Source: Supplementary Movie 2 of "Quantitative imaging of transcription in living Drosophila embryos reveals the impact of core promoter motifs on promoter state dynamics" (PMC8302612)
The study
The authors place different 100 bp core promoters between the same snail (sna) enhancer and a yellow reporter carrying 24 MS2 stem loops, all at one genomic site, and film transcription in early embryos. Maternally supplied MCP-GFP binds the MS2 RNA, so transcription sites appear as GFP spots; His2Av-RFP marks nuclei.

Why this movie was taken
It shows one promoter of a TATA box series, snaTATAlight, in which the TATA box of the sna promoter is replaced by the TATA-like sequence of the kr promoter. The view is the presumptive mesoderm on the ventral side during nuclear cycle 14. It is a false-colour rendering, not raw fluorescence: each shape is a segmented nucleus, coloured by the GFP intensity of its transcription site at that moment. Grey is inactive and yellow is highly active; red and orange are presumably intermediate (not defined in the text). Movies 1-3 share the intensity scale. Single panel; stacks of 30 planes, 0.5 µm apart, every 3.86 s; printed clock 00:00:00 to 00:41:02 (h:min:s); no scale bar.

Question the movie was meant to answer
When, in which nuclei and how strongly is the reporter transcribed with this altered TATA box?

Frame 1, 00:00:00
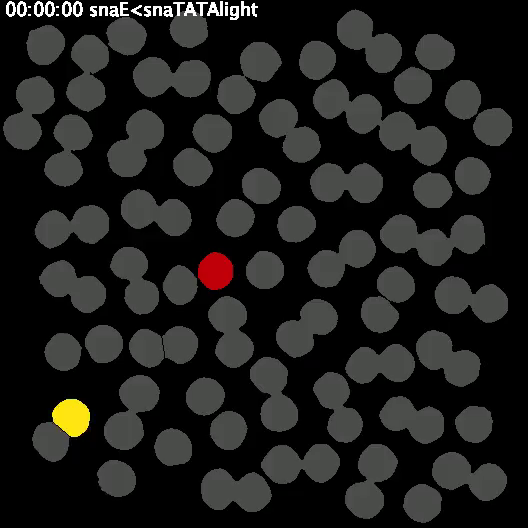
The system is the ventral side of a syncytial fly embryo, where nuclei share one cytoplasm just beneath the surface. In these presumptive mesoderm nuclei, the Dorsal and Twist proteins are known to act through the sna enhancer, which drives transcription from the core promoter next to it. There TBP, within TFIID, binds the TATA box and helps assemble the machinery that loads RNA polymerase II. As polymerases copy the MS2 loops, MCP-GFP collects on the nascent RNA. In related sna transgenes about 4.5 kb follows the loops and polymerase is taken to move at 25 bp/s (PMC13120686), so each transcript should stay visible for about three minutes. With enhancer and genomic site held constant across the series, the experiment asks how the kr TATA-like sequence affects the timing and strength of firing.

The nuclei appear to have just left mitosis 13: they are round, and many lie in close pairs, probably sisters still moving apart. Mitosis shuts transcription down and clears nascent RNA, which fits a field that is almost entirely inactive. Only two separated nuclei carry signal. They may be very early reactivators, but misassigned GFP specks are also possible. A real signal should persist for minutes, so whether they stay active will decide.

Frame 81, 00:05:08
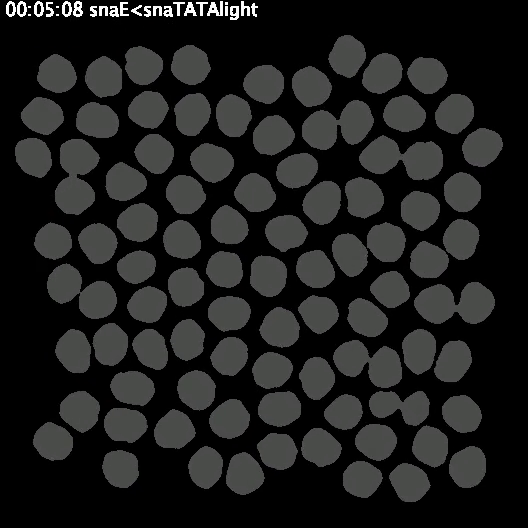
The reporter is still in its post-mitotic lag: over five minutes no nucleus holds a signal for even two time points 8 s apart. Meanwhile the nuclei are settling into interphase. Most sister pairs have moved apart into a more evenly spaced layer, probably pushed by their centrosomal microtubules and the actin-rich cortex, as known in syncytial embryos. During this lag, nuclei usually re-import factors such as Dorsal and Twist, decondense chromatin and rebuild the initiation complex. TBP loading on the weaker TATA-like sequence may add delay, but only comparison with the other promoters can show that.

Both initially active nuclei are silent by 0:07. From then on, single flashes hop between nuclei: 28 in 23 different nuclei, never more than three at once, including two edge nuclei at 3:20. A transcript on this gene should stay visible for about three minutes, so flashes this short are much likelier to be GFP specks than early reactivation. They set a false-positive floor of about 0.7% of nuclei per time point.

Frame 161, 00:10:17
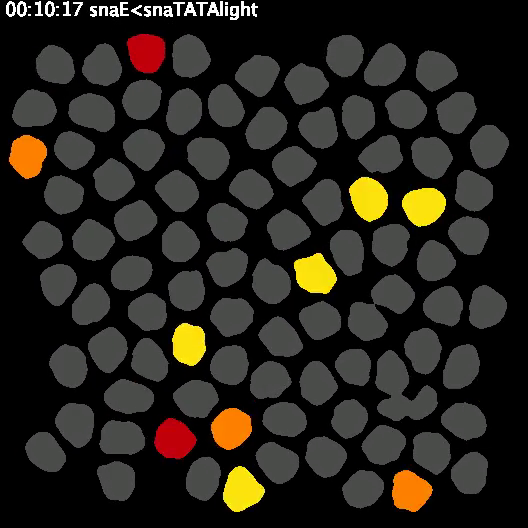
The promoter has now begun firing in a minority of nuclei, and asynchronously. A central nucleus is detected on and off from 5:55 and at every time point only from 9:23. A second comes on at 7:19 and is steady from 7:35, as expected when new polymerases load before earlier ones finish. By 10:17 eleven nuclei have been active for most of the preceding minute and ten carry signal at that moment, about one in nine. Neighbours probably see similar Dorsal and Twist levels, so this mosaic suggests a chance-dominated step at each gene copy, perhaps enhancer activation or TBP/TFIID assembly on the TATA-like sequence; the movie cannot separate these. Known work also finds stochastic post-mitotic reactivation times to be a major source of variability between nuclei (PMC13120686).

The active copies change intensity class at random between time points, matching their previous class only about a third of the time. Real nascent RNA could not reshuffle within 8 s, so the classes do not report polymerase load here; persistence of signal is the more reliable evidence of firing. Dropouts of a few time points are common and need not be pauses.

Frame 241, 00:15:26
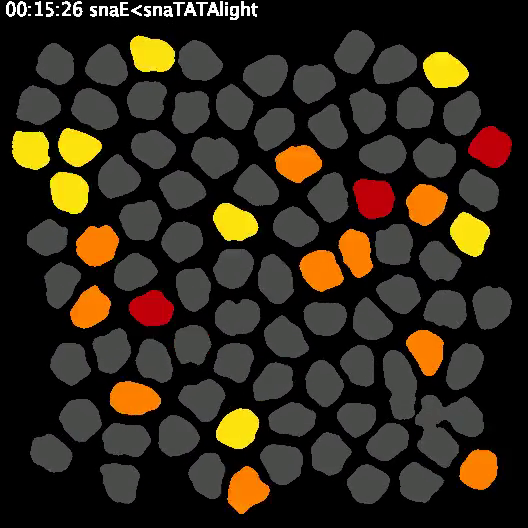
The promoter is now recruiting more nuclei into activity: 21 carry signal, up from 10 five minutes ago, or a bit under one in four. Nuclei with sustained signal rise from 11 to 21, by twelve gains against only two losses, so this is net recruitment rather than balanced switching. The moment-to-moment count is irregular, from 8 at 10:48 to 23 at 15:18, largely because active nuclei drop out of detection for a time point or two and return.

Some gene copies look reliably engaged. One interior nucleus is active at all but the last time point, and another fires almost unbroken from 11:58 to 15:03. One near an edge is active from 10:40 to about 12:30 and then mostly silent. That is near the shortest period a single group of polymerases could produce, so it may be one burst. A second edge nucleus, active at the start, is silent after about 12:45 for the rest of the interval.

Most nuclei remain silent among active neighbours, so activation is still asynchronous. Whether unstable TBP binding to the TATA-like sequence causes this needs the other promoters.

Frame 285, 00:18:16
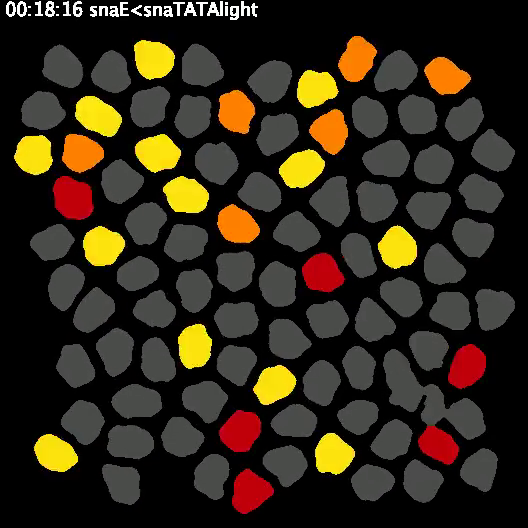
Recruitment has paused: gene copies start and stop at similar rates. The active count averages about 19 in both halves of the interval, dipping to 15 near 17:00 and reaching 25 only at the end. Counting nuclei active for most of the preceding minute, eight have joined and ten have left. The share of nuclei in the highest class varies widely from one time point to the next, so it gives no sign that polymerase load per copy is rising.

The turnover is visible in single nuclei. One interior nucleus, silent before, is active at every time point from 16:28, and one at the edge from 16:51, as expected of copies that newly fire. Near the opposite edge, a copy steady until 16:51 is then mostly silent, and a fourth is active until about 16:12 and almost entirely silent afterwards. Both silences outlast the brief detection gaps seen elsewhere, so initiation has probably stopped and the remaining polymerases run off.

Silent and active neighbours remain interspersed, so onset is still unsynchronised.

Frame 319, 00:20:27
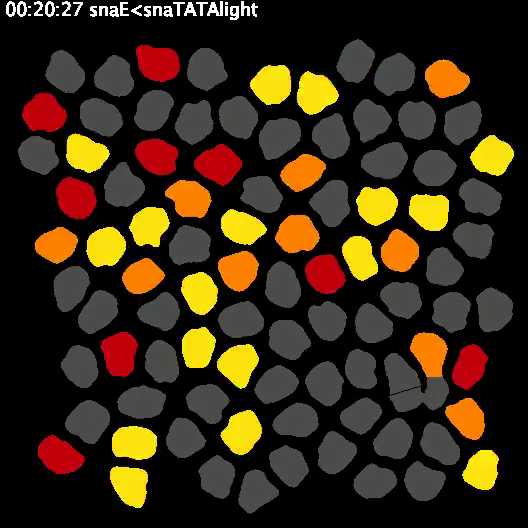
The reporter is now recruiting gene copies faster than it loses them: nuclei with sustained signal grow from about 19 to 27, with thirteen gained and five lost. The momentary count stays between 23 and 31 until 20:19, then jumps from 25 to 36 at 20:27, about two in five. A jump of eleven in 8 s is partly detection flicker, although the growth beneath it is real.

Several central nuclei start at different times and keep their signal: one is active throughout, another from 19:02. Near an edge, one starts at 19:41. Such persistence fits repeated polymerase loading. Another interior nucleus is silent from 19:18 onward, probably a burst ending, and an edge nucleus fires from 19:02 for little more than a minute before going silent.

Activity is also regionally biased. Over this interval nuclei on one side are active about 38% of the time and on the other about 20%, with one quarter of the field lowest at 15%. Enhancer input or spot detection with depth may therefore vary across the field, so chance may not explain the whole mosaic.

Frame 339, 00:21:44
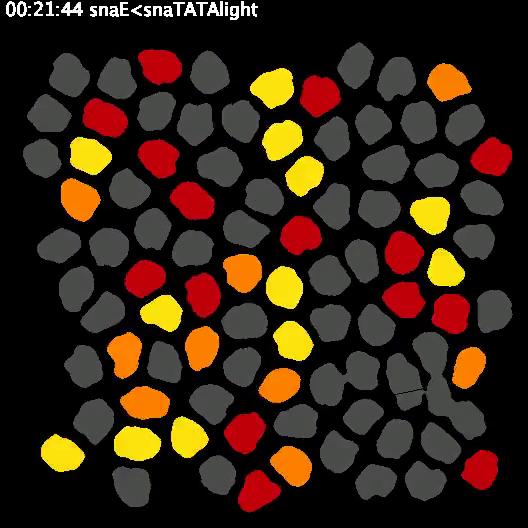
Recruitment surges rather than levelling off. The active count is about 36 at both ends of this 77-second interval, but the starting value was a brief high: the preceding count was 25, and the mean rises from 35 in the first half to 39 in the second. Nuclei active for most of the preceding minute grow from 27 to 41, with nineteen gained and only five lost. Most of the apparent losses are momentary: nine of the thirteen nuclei silent at the end but active at the start still belong to copies in sustained firing.

Recruits appear across the field. Two neighbouring interior nuclei are active at every time point from 20:50, one near an edge is active throughout, and several near the opposite edge settle into nearly continuous signal, as expected when polymerases keep loading. The intensity classes reshuffle too quickly to show whether load per copy changed.

The regional bias has narrowed but not vanished: three quarters of the field are active 41 to 48% of the time, while the fourth, where segmented nuclei merge, reaches 27%. Missed spots may contribute there, as may later activation.

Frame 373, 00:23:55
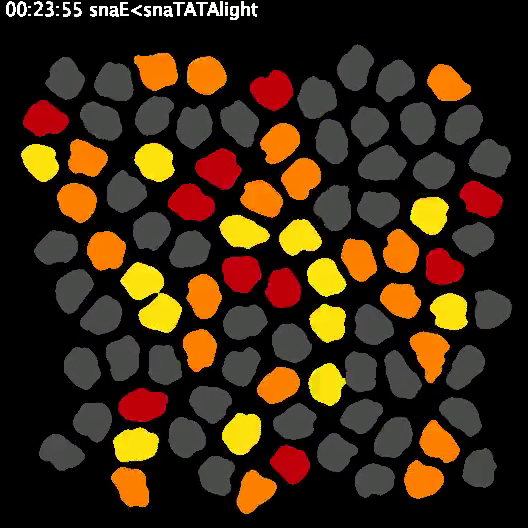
The surge of recruitment gives way to exchange: the active count creeps from a mean of 39 to 40, reaching 43 at 23:55, while nuclei with sustained signal stay near 40, about ten joining and ten leaving. Some 28 nuclei are active at four-fifths or more of the time points and 35 are almost always silent, so the field is a mixture of engaged and disengaged gene copies rather than uniform flicker.

One interior nucleus is active at every time point from 21:52 and another, near the lagging part of the field, from 22:15, consistent with repeated initiation. A third is silent from 22:07 onward, and one near an edge fires from about 22:00 to 22:54 and stops. Those silences last longer than most detection gaps, so these are probably bursts ending.

Within the formerly merged patch, one nucleus now fires intermittently. Its outline repeatedly fuses with a silent neighbour's when its own signal is off, so some spots there may be missed. It then stands separate and is still silent at times, so merging is not the whole explanation. Nearby, a nucleus lights at 23:32 as its neighbour blanks. Both are active at 23:40 and 23:47, so this is not simply one spot swapped between them.

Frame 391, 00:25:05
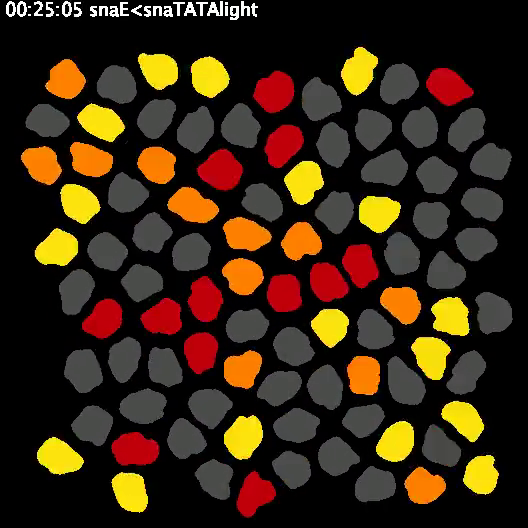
Gene copies are again recruited a little faster than they fall silent. The momentary count begins at 43 and ends at 42, but its mean rises from 42 to 47 across the interval, peaking at 49 at 24:57. Nuclei with sustained signal grow from 39 to 45, ten joining and four leaving. Roughly half the nuclei are therefore engaged. Of the thirteen nuclei that seem lost between the end points, about half are only momentarily undetected.

One nucleus near an edge is active at nearly every time point from 24:03, and another, on the same side, from 24:26; both look like genuine recruits. An interior copy stays silent from 24:03 and another from 24:42, as if initiation had stopped and its polymerases had run off. Changes of class within 8 s are too fast for loading or run-off and are not read as pulses.

Many nuclei near one corner and in the lagging quarter stay silent throughout, perhaps from weaker enhancer input, poor detection or chance.

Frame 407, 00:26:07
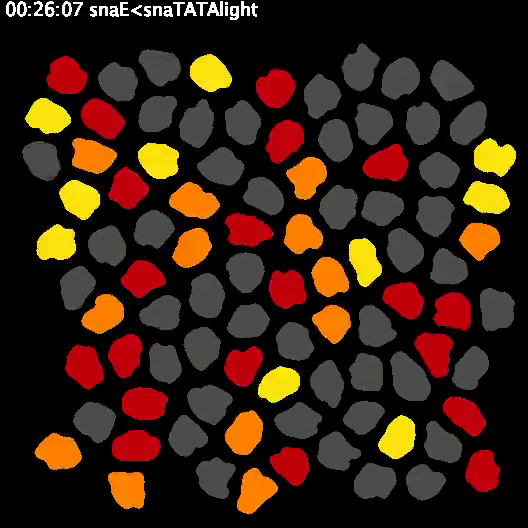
Gene copies now switch off and on at equal rates, so a plateau near half the nuclei looks plausible: the count runs from 42 to 43, with 41 to 47 in between, and 45 nuclei have sustained signal at both ends, nine joining and nine leaving. Most of the end-point changes are briefer than that. Nine of the twelve nuclei silent at the end but active at the start are still in sustained firing, having only missed detection for a moment. The lowest class happens to fill at 26:07, but classes reshuffle at every time point, so this is no evidence of falling polymerase load.

A nucleus near an edge, silent at 25:05, is active at every time point from 25:13, and an interior one is continuous from 25:44; both look like copies that have begun to fire. Another interior copy is silent from 25:36, probably a pause in initiation.

Among edge nuclei that had looked persistently silent, two adjacent ones light together within the last 8 s. One time point cannot distinguish the start of firing from specks.

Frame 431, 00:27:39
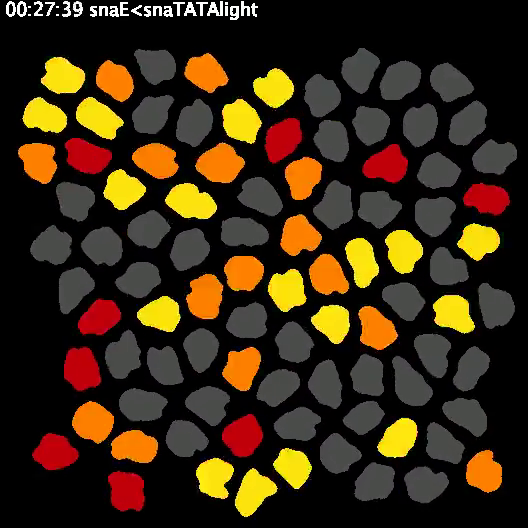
The population stays in turnover near its plateau, with slightly more copies stopping than starting: 39 to 43 nuclei are active, averaging 41, while those with sustained signal slip from 45 to 39. Some 32 nuclei are active at four-fifths or more of the time points and 33 are almost always silent. The highest class ranges from 10 to 19 nuclei, the scatter expected if classes are drawn at random, so polymerase load cannot be said to dip or rebound.

Some gene copies behave like real recruits. One interior nucleus is active at every time point from 26:14, and one near a corner from 26:45, as repeated loading would produce. Another, interior, fires from 27:24. Near an edge one nucleus is silent after 26:53, and an interior copy after 27:09, probably bouts of initiation ending.

Of the two edge nuclei that lit at 26:07, both are silent at the next time point. One then fires almost continuously from 27:01, so its promoter is competent and the long silence there was not a permanent block. The first flash remains uncertain.

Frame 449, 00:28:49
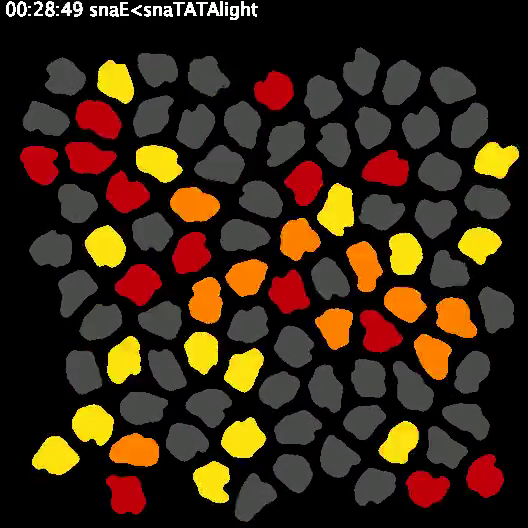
The plateau holds, with sustained firing edging up rather than down. The momentary count falls from 42 to 39, peaking at 47, but nuclei with sustained signal go from 39 to 43, nine joining and five leaving. Nine of the thirteen nuclei silent at the end but active at the start are still in sustained firing and have only dropped out of detection. The lasting losses lie mostly along one edge, where reduced enhancer input, poorer detection or chance could explain them.

Several nuclei look like genuine recruits: one is active at every time point from 27:47 and another, interior, from 28:10, as expected when polymerases load before earlier ones finish. Of the edge pair that flashed at 26:07, the second fires at consecutive time points from 28:02, so both promoters can be engaged.

Classes change in neighbouring nuclei no more alike than in distant ones, so a few central nuclei sharing a low class at one moment reflects chance, not a common pause.

Two groups, one near a corner and one in the lagging quarter, stay largely silent, consistent with persistently weaker enhancer input or poor detection.

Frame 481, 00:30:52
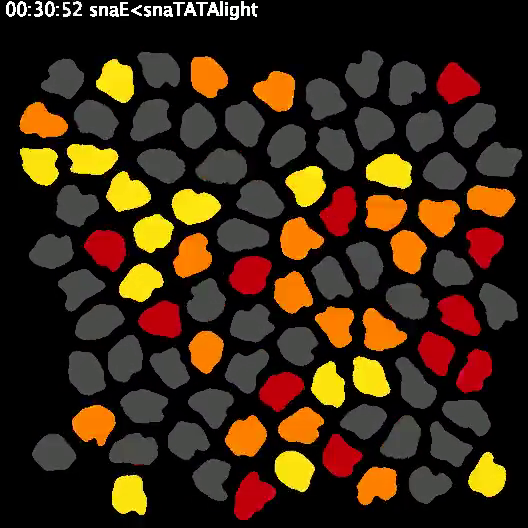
The plateau holds, with gene copies turning over at balanced rates: the active count stays between 39 and 45, and about eleven nuclei enter sustained firing while about twelve leave it. The net rise from 39 to 44 is within the flicker.

The main change is where firing occurs. The quarter of the field that had lagged is now active 51% of the time, level with the most active of the others. Two nuclei in its silent block are active at every time point from 29:04, a third almost continuously from the same time, and a fourth from 29:20. Four neighbours coming on within 16 s is suggestive of shared input or improved detection, but chance is possible. It also shows that these promoters were competent and late rather than shut off.

Near a corner, one nucleus of another silent group is active at every time point from 29:58, while its neighbours flash only briefly. Elsewhere, an edge copy that had been steady is silent from about 30:36 to 30:44 and another near the lower edge from about 30:21, probably bouts of initiation ending.

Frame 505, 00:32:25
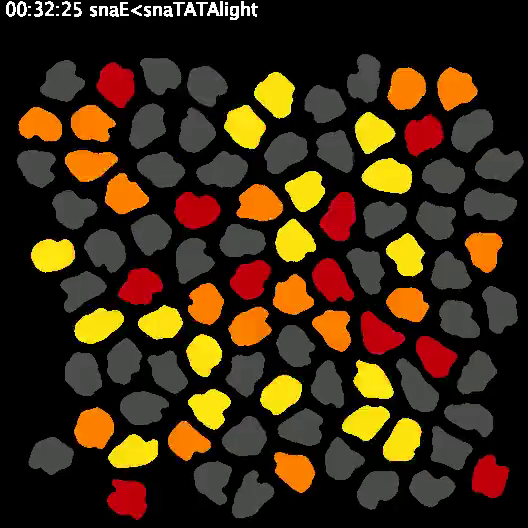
The half-active balance holds, sustained by exchange of gene copies rather than by constant firing in all of them: 44 nuclei are active at both ends, with a low of 38 at 31:39, and about eight enter sustained firing while about ten leave it. Around 29 nuclei remain active at four-fifths or more of the time points, so a large minority of copies is firing almost continuously.

Several copies look like true recruits. A central nucleus is active at every time point from 31:15 and a lower interior one is nearly so from 31:46, as polymerase loading would produce. Near the lower edge, one copy recruited two minutes earlier is silent from 31:23, and an interior copy from 31:31. Bouts of about two minutes are close to the time one transcript needs to clear this gene, so each may reflect a brief period of initiation followed by run-off.

Two nuclei in the largely silent upper corner now fire at most time points from about 31:25, so promoters there remain competent. The opposite lower quarter is now the quietest, at 32%.

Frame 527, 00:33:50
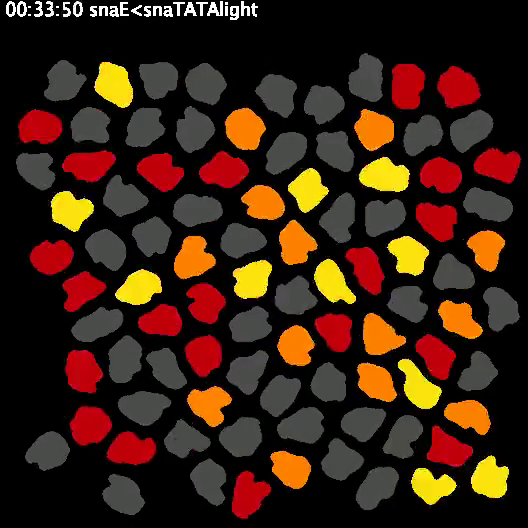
The half-active balance persists through continued exchange of gene copies. The count swings between 36 at 32:33 and 49 at 33:34 and ends at 46; about twelve nuclei enter sustained firing while about eight leave it. At 33:50 the lowest class holds 22 nuclei and the highest 11, but active classes are reshuffled at every time point with no tendency to move together. This needs neither a general fall in initiation nor reduced detection.

One interior nucleus is active at every time point from 32:40, and one nearer an edge from 33:11, as expected of copies that have begun loading polymerases repeatedly. Another interior copy, continuous until 32:56, is silent from 33:03 onward, probably a burst ending. The central copy that joined near 31:15 remains in sustained firing, so its initiation has continued for more than two minutes.

Persistent copies are now commonest in the middle of the field, while silent ones are scattered around it.

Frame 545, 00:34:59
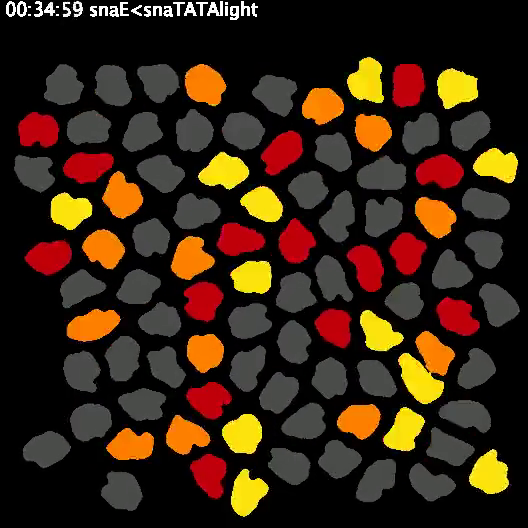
Firing reaches its highest level so far: the active count averages about 46, peaks at 52 at 34:36 and ends at 43. Sustained firing is close to balanced, about twelve nuclei joining and ten leaving. Many of the end-point losses are momentary, since about seven of eighteen still belong to copies in sustained firing. The class composition at 33:50 is replaced at the next time point, as it is throughout, which says nothing about load or detection across the field.

Near the lower edge, a copy is active at every time point from 34:05, and one near another edge from 34:28, both consistent with newly started initiation. The interior copy that came on at 32:40 is silent from 34:36, a bout of about two minutes, and a lower one is silent from 34:28. The long-firing central copy recruited near 31:15 is silent after the opening moment. Each probably stopped initiating and lost its remaining polymerases to run-off.

Activity is now nearly even across the field, 46 to 53% in every quarter, so the earlier lag of one quarter has gone.

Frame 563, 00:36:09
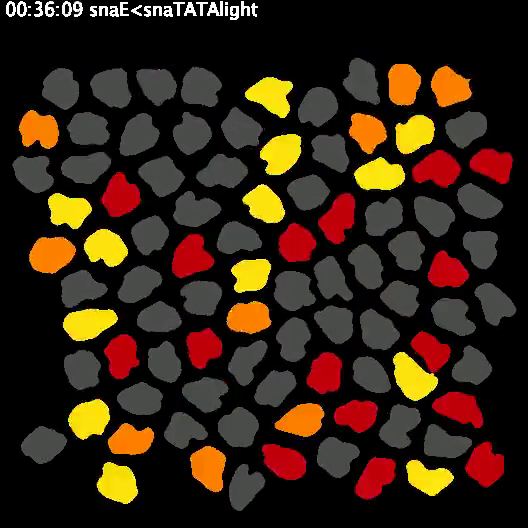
The half-active balance is giving way to a net loss of firing. The active count averages 41, down from about 46 in the preceding interval, and ends at 38. About thirteen nuclei leave sustained firing while only about seven join, and 22 rather than 28 are active at four-fifths or more of the time points. The dip to 34 at 35:30 followed by 45 one time point later is flicker, but the fall in sustained copies is not.

Recruitment continues meanwhile: an interior nucleus is active at every time point from 35:46, and another nearly continuously from 35:23. An interior copy near one side is silent from 35:38, probably as initiation stops.

Firing is regionally uneven. In one corner several neighbouring nuclei are active at every time point, although that corner had been silent during the mid-movie plateau, while several neighbours near the adjacent corner stay silent throughout. Such clustering may reflect slow local differences in enhancer input or detection, although moment-to-moment switching is not shared between neighbours.

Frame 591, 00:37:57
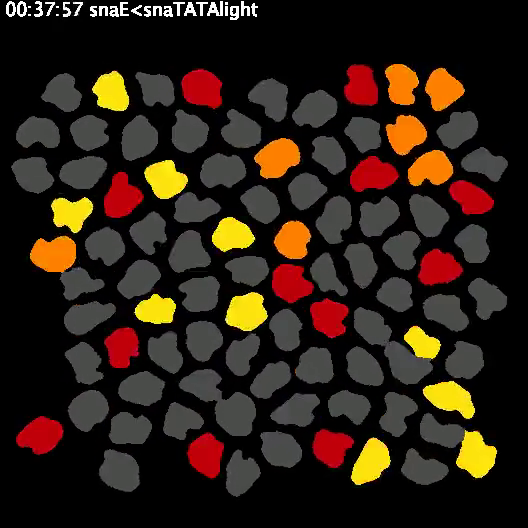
The reporter is now in net decline: the active count averages 41 in the first half of the interval and 34 in the second, ending at 29, about one in three. About thirteen nuclei leave sustained firing and nine join, extending the loss already under way. Classes remain mixed in equal proportion as before, but they do not report load, so they cannot tell fewer firing copies from weaker ones.

The low activity follows one side of the field (about 32% there against 46% on the other) more than the upper or lower half. Silent nuclei also begin to show slightly smaller outlines than active ones, so spots leaving the detectable depth could contribute. Weakening enhancer input is another possibility; Snail protein is known to repress through the sna distal enhancer late in the cycle (PMC12402238), but nothing here reports it.

Promoters can still be recruited. A central copy is active at every time point from 36:17, one near a corner at almost every one from then, and a lower-edge one almost continuously from 37:03. A central copy is silent from 36:48, and a long-active lower-edge copy from 37:26, probably as initiation stops. Two touching lower nuclei briefly share an outline at 37:03, making their switching unreliable.

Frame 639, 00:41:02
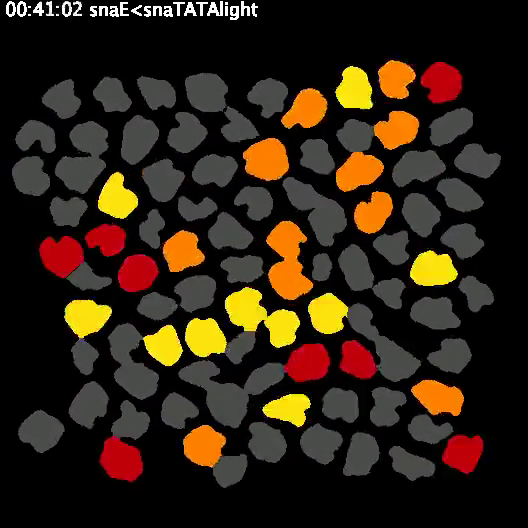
The reporter ends the movie firing in about one nucleus in three, below its mid-movie plateau, and the decline is sustained: after a rebound to 40 at 38:59, the active count averages 34 in the first half of the interval and 29 in the second, with a low of 24 at 40:54. More copies leave sustained firing than join it.

Recruitment has not stopped. Two lower interior copies are active at every time point, from 38:44 and 39:15, and a lower-edge one almost continuously from about 39:40. An edge copy that had been continuous is silent from 40:00 but for one flash, and a lower-edge one nearly so from 39:38, probably bursts ending.

Nuclear outlines now separate the two groups. The quarter of nuclei with the smallest outlines is active only about 5% of the time and the largest quarter about 59%, and typical silent outlines shrink while active ones do not. Small nuclei are probably leaving the imaged volume or being poorly segmented, so part of the decline may be lost detection rather than silenced promoters.

Five central neighbours share the highest class at 41:02, which random classes can produce. Overall, this promoter supports asynchronous, intermittent firing; only the other promoters can show how much the TATA-like sequence causes.

